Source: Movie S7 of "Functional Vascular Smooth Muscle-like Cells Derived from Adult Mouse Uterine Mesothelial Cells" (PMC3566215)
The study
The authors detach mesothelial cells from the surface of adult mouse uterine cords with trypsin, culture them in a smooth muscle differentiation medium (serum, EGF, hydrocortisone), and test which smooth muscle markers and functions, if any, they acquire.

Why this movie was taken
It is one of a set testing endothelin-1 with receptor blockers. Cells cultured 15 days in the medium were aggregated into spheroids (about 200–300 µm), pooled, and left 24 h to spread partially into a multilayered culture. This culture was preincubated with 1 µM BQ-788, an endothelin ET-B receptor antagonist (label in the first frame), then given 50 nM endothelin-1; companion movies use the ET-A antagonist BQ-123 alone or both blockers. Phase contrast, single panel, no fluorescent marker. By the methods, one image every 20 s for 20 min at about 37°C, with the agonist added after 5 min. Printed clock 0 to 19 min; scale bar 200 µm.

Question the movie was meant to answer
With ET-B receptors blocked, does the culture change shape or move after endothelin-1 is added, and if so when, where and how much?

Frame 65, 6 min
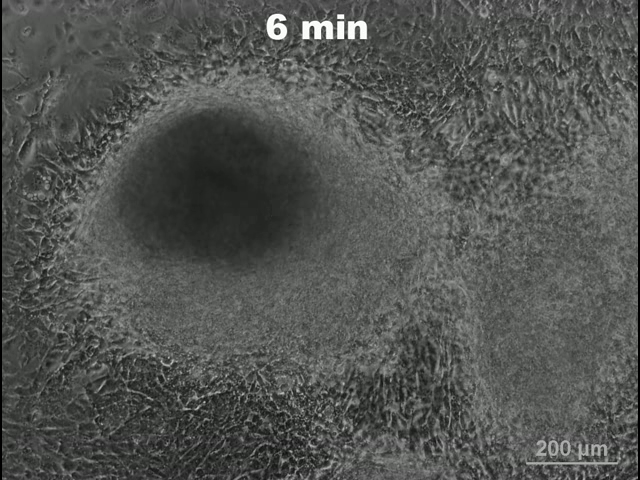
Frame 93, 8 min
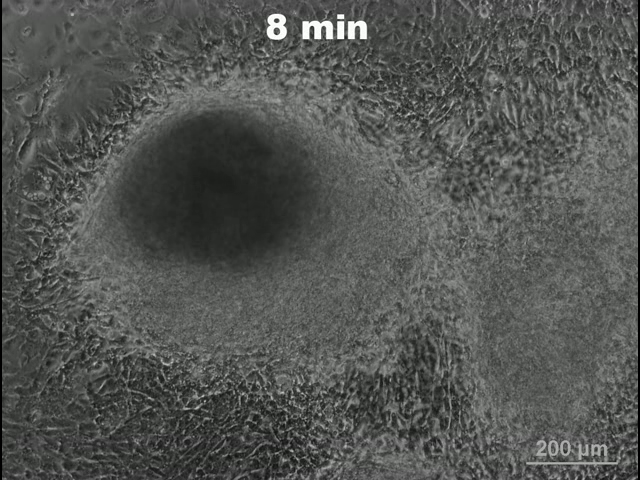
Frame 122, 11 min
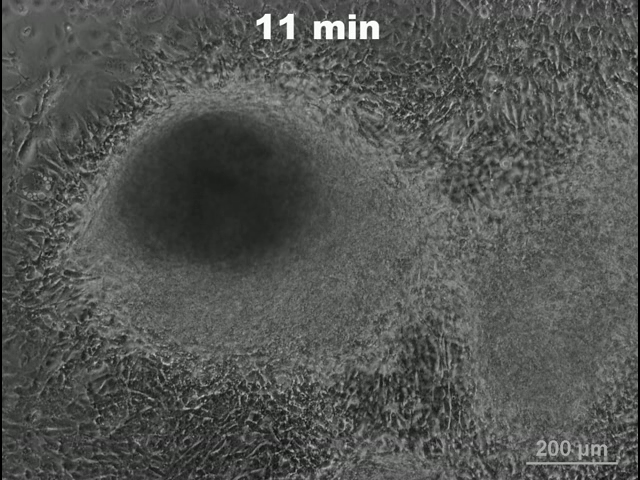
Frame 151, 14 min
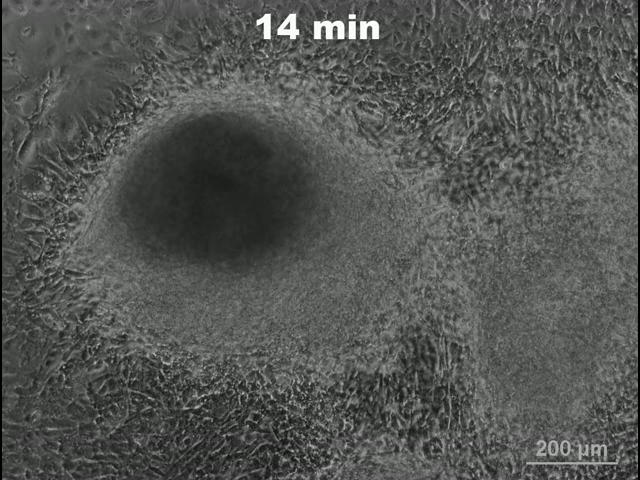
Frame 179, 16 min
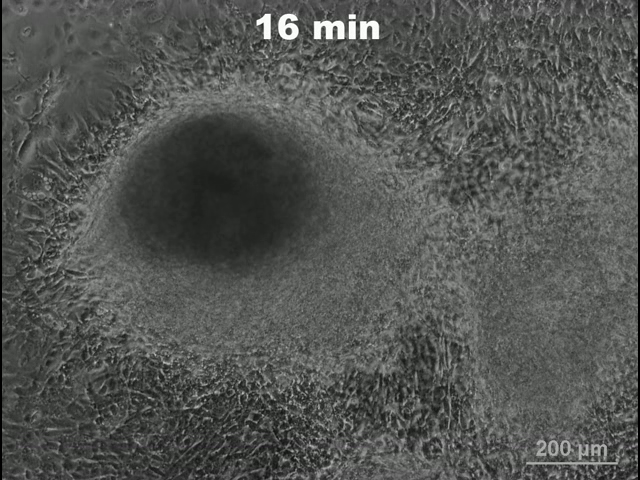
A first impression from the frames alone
Uterine cord mesothelial cells contract within about a minute of endothelin-1 although ET-B is blocked. Seen: cells do not move relative to one another for 5 min under BQ-788. After the nominal endothelin-1 addition, fringe cells converge from several sides (about 0.3 µm by 6 min, 5–6 µm by 8 min, about 18 µm by 19 min by the notes) while distant flat cells stay put. Established: ET-A and ET-B can both drive smooth muscle contraction. Inference: free ET-B is not required, so cells of mesothelial origin probably have a working ET-A to actomyosin route after 15 days. This is one culture, and movement alone does not identify the receptor.

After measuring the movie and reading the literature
Endothelin still contracts these cells with ET-B blocked
In the one movie available, mouse uterine surface cells turned into muscle-like cells pull inward within about a minute of endothelin-1 although one of its two receptors (ET-B) is blocked, whereas a culture with both receptors blocked stays nearly still, as the source paper already reports.

What could not be tested comes first: there is one BQ-788 movie, no media-only movie, no receptor knockdown and no actomyosin inhibitor, so receptor and mechanism rest on drug selectivity.

Mesothelial cells from the mouse uterus, cultured towards smooth muscle, received endothelin-1 while its ET-B receptor was blocked. The first reader saw this culture contract about a minute later. In this movie (1 of 1) that is correct. For five minutes the culture only drifts as a whole, with field areal strain within 0.03 % of zero. Strain leaves zero between 5.6 and 5.9 min and reaches -1.78 % at 19.6 min. A ring of cells is pulled towards the dome, compressed to about -14 % locally and strongest beside the narrow apron, while cells outside it are stretched. The fastest patches moved 6 µm by 8 min and 18-19 µm by the end. Sharpness did not change at onset, and synthetic contractions down to 0.2 % were recovered. Not all distant cells stay put: the top right corner moved 7.5 µm, perhaps pulled by a second aggregate (cause inferred).

Of four endothelin movies, three contract: S7, S1 without blockers (-1.72 %) and S8 with BQ-123 (-1.53 %, late); S6 with both blockers does not (+0.01 %). Angiotensin II gives 0.00 % and KCl -2.27 %. Small movements remain in the negatives: up to 4.4 µm of creep in S6 and about 0.9 µm median in S5, without net strain. Fluid addition and drift are thus unlikely, and free ET-B is probably not needed. ET-A is the likely route; the step to actomyosin is inference.

The paper already reports this. It grades Movie S7 intermediate to strong and concludes that ET-A dominates; Fig. 7B2 lists BQ-788 as '+', weak, n = 2, which contradicts the text. The movie sides with the text. Related vascular work agrees: aortic muscle spheroids contract to endothelin-1 within minutes, and loss of smooth muscle ET-B leaves the response of mouse femoral artery intact.

One lead remains. In S8, with ET-A blocked, contraction starts about two and a half minutes later than in S7 and is still growing at the end. Its displacement is only about a third of S1 and S7, the aggregate and magnification differ, and it is one movie, so 'very weak' is partly fair. It could reflect slow ET-B contraction or gradual escape from BQ-123; neither was tested. The listed finding is real and ordinary.

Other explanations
1. Drift, focus or magnification change: about 2 %. Against: strain is a ring with a stretched exterior, not uniform, and sharpness is flat.
2. Mechanical or thermal effect of adding fluid: about 4 %. For: fields shift at the addition frames, and S5 moves slightly after addition. Against: S6 and S5 show no net strain.
3. Spontaneous contraction that happened to start near 5 min: about 4 %. For: S1 has a small trend before addition (-0.14 % over 5 min). Against: S7 has none.
4. Residual ET-B signalling because 50 nM endothelin-1 partly overcomes BQ-788: about 10 % as the main route. Against: S6 has the same BQ-788 and shows no net strain. A contribution is not excluded, and S8 suggests that ET-B can contract.
5. Difference between cultures rather than receptors (S6 a poor responder): about 10 %. For: one movie per condition and n = 2 cultures in the table.

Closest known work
Nearest: PMC3566215 (source, opened): same finding and conclusion. Left as new: only onset, strain and displacement numbers for S7, and the late contraction in S8.
PMC9818396 (opened, passages read): mouse aortic muscle cell spheroids contract to endothelin-1 within 5 min by time lapse. Same assay type and agonist; different cell origin, and no BQ-123/BQ-788 test in the passages returned.
PMC5222555 (opened, passages): deleting smooth muscle ET-B leaves mouse femoral artery contraction to endothelin-1 unchanged, while mesenteric arteries kept in culture medium gain an ET-B contraction. Same division of labour and a precedent for S8; different tissue.
PMC5723704 (opened, passages): ET-B clearance of endothelin-1 and BQ-788 in arteries; different tissue and readout.
PMC6449838 (opened, passages): endothelin calcium responses and EDNRA in iPSC-derived vascular muscle.
PMC13516358 (opened, passages): brain pericytes, ET-A dominated by its abstract.
Abstract openings only: PMC3027698, PMC6517891.

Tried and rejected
Frame differencing as a measure of motion: spikes at frames 40, 54 and 65 mix field shifts and labels. Long-range matching from frame 52 lost fringe patches (371 of 416 kept); replaced by chained tracking, 551 of 551 kept. Projection on end-point vectors was unusable in S6, where it follows small drift and creep (0.26 at addition rising to 0.51 with strain near 0). The S1 maximum of 35.7 µm lies at the frame edge and was not used. Two scripts failed and were rerun. Idea that BQ-788 enhances contraction by blocking clearance: S7 and S1 differ too little, one movie each; dropped.

